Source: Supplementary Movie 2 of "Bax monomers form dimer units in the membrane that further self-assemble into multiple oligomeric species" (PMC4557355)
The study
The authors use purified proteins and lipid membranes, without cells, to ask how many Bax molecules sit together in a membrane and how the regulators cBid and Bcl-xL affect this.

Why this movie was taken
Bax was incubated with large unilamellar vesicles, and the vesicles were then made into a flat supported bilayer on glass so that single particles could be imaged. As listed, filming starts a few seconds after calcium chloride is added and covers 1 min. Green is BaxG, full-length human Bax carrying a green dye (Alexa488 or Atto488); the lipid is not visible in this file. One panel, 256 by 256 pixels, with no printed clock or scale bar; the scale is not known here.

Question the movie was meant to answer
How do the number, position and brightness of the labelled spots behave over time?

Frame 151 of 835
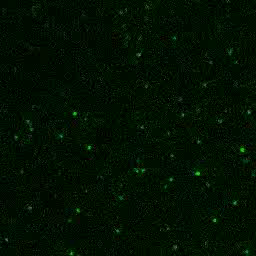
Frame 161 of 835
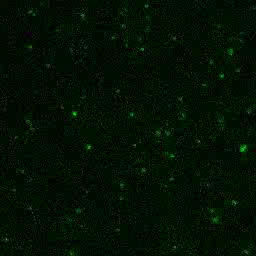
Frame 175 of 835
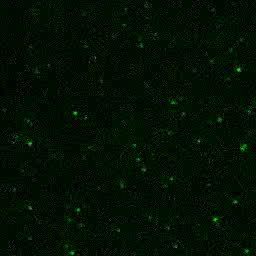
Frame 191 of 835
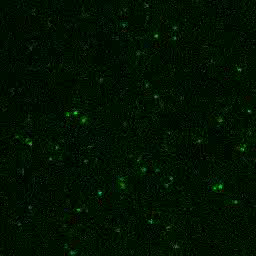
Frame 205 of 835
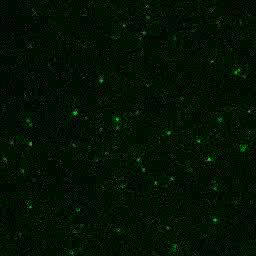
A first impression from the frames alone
A few Bax sites stay usable for hundreds of frames while most neighbours die. Seen: the lower site is lit in sampled frames from 143 to 215, again at 286, 310 and 358, is not evident from 382 to 572, and returns at the same place from 596 to 647. The upper site is lit at 382, 435, 453, 572 and 692 and weakly through to 835. Another lower-left site recurs between 263 and about 739. Most other sites are dark long before. Inference: survival looks heavy-tailed, as if a minority of sites hold many labelled Bax molecules that light a few at a time, or hold dye in a protected environment, or are replenished by new Bax. Each would bias a copy number taken from brightness at one moment.

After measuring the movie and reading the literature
Some "bleached" Bax spots light up again
About 4% of the Bax spots in this movie (8 to 9 of 229) go dark for seconds and then light again at almost exactly the same place, but most spots seen late had simply appeared late rather than survived unusually long.

The controls that would settle the cause do not exist here: no washed same-field movie, no labelled monomer on glass, no paused illumination. So what follows separates seen from inferred.

Bax sits still on the glass-supported membrane in this movie, which Supplementary Fig. 2b identifies as Movie 2. Seen: the lower site is lit at frames 127-399, near dark, then lit at 591-657. The upper site is lit at 369-461, dark, then lit from 557. Each returns within about 0.2 px, 15-20 nm. The third site flickers from 215 to 793 without a long gap.

Across 229 sites, 13 recurrences pass a darkness test and 8 fall within half a pixel, against 0.23 by chance. A drift-aware repeat gives 6, 9 or 10 depending on the darkness limit. Most dark gaps last 2.6-7 s. Gaps beyond 100 frames are few, 1 to 3, and the strictest count is within chance, so returns after very long darkness are weakly supported beyond the lower site. Movie 3, the bleaching movie, gives 22 against 1.3, with coarser pixels.

The survival claim mostly fails. Of 34 sites lit at frame 600 or later, 29 were first detected after frame 200; 18 of these passed a strict dark-before test. They are mainly young. Of 56 sites lit at the start, three last past frame 600 where one exponential predicts four. Fits over all sites and over new sites do prefer two components, which counts for a mixed population, but the extra one is short. Brighter sites did not last longer; the trend is slightly opposite.

Inferred, about 70%: vesicles keep landing, and dyes on some immobile particles enter reversible dark states. Against this, several returns are brighter than before, one site switches fully off and back at about four times the usual last level, and 42 of 218 late onsets in Movie 3 were at places dark before. Re-landing at preferred spots therefore stays possible, about 20%.

The paper describes appearance and final bleaching. Its typical trace in Fig. 3e spikes after the last fitted step, and the text read does not discuss it. Supplementary Figs 3, 4 and 7 and Figs 2 and 4 do not plot recovery. Reactivation is a known hazard in step counting (PMC10875188). What is left is a count of in-place returns for this protein. Any bias in copy number is unmeasured.

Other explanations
A. New Bax or vesicles landing at the same site. For: landing is likely throughout; return brightness sometimes rises (14 to 25 at x 62, y 236; upper site 10 to 40 near frame 430); in Movie 3, 42 of 218 late onsets were at places dark before, so arrivals or initially dark labels occur there too and its washing is only inferred from Supplementary Fig. 7. Against: return within 0.5 px is far above jittered chance, although that null does not model preferred docking at a defect. No lipid rise at green onsets (0.26, sd 0.47), but the movies may not be simultaneous. About 20%.
B. Several labels lit a few at a time. For: multi-level traces. Against: brightness does not predict span. About 20% as a contributor, compatible with dye recovery.
C. Durable minority or heavy tail. For: all sites (AIC gain 59) and new sites (46) need two exponentials, and so do two arrival cohorts (12, 25), with long parts of 143-202 frames. Against: the added component is short (16-21 frames), as brief visitors or threshold crossings give; the long parts do not exceed the start cohort's 216. About 8%.
D. Different particles nearby. Rejected as the explanation of the 0.5 px group; likely for those at 1-2 px (4 of 13).
E. Compression, duplicates, drift. Frozen blocks about 0.1%, no duplicates; early drift was allowed for in a check. A background drop at 209-213 changes levels, not positions. About 2%.

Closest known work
Nearest opened: PMC10875188 FluoroTensor says blinking or reactivation after bleaching must not be counted as extra steps; same hazard, other proteins.
PMC9485244 Tat receptor (opened, 37): step counting in membrane vesicles with blinking seen and judged tolerable; mNeon label.
PMC4439177 (opened, 39): reversible dark states cause overcounting errors of about 50% if neglected together with label stoichiometry; Alexa 647.
PMC9858377 (opened, 30): warns of label dark states in membrane bleaching counts; Cy5.
PMC8336786 (opened, 31): amyloid step counting; dye chosen to limit photoblinking.
PMC4557355 (source, opened): same particles; recovery not analysed.
PMC7536177 (not opened, abstract only): blinking cycles of several seconds. PMC3272474 unavailable (36).
Left as new: only the count of in-place returns for 488-labelled Bax particles in these two movies.

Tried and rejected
Looser count of 49 recurrences: not used as recovery, many gaps glow. Green-red arrival correlation: 0.0041 (sd 0.0009) at zero shift, barely above mirror controls (0.0034-0.0039); first-frame shifts differ between movies; no conclusion. Onset-triggered lipid signal: none. Two-population fit over all sites: favoured, but the extra part is short. A pre-onset dark test left 11 of 29 late-lit late-first-seen sites unconfirmed as dark before. Per-particle copy number not attempted because of display scaling and compression. Jitter null does not model defect docking.

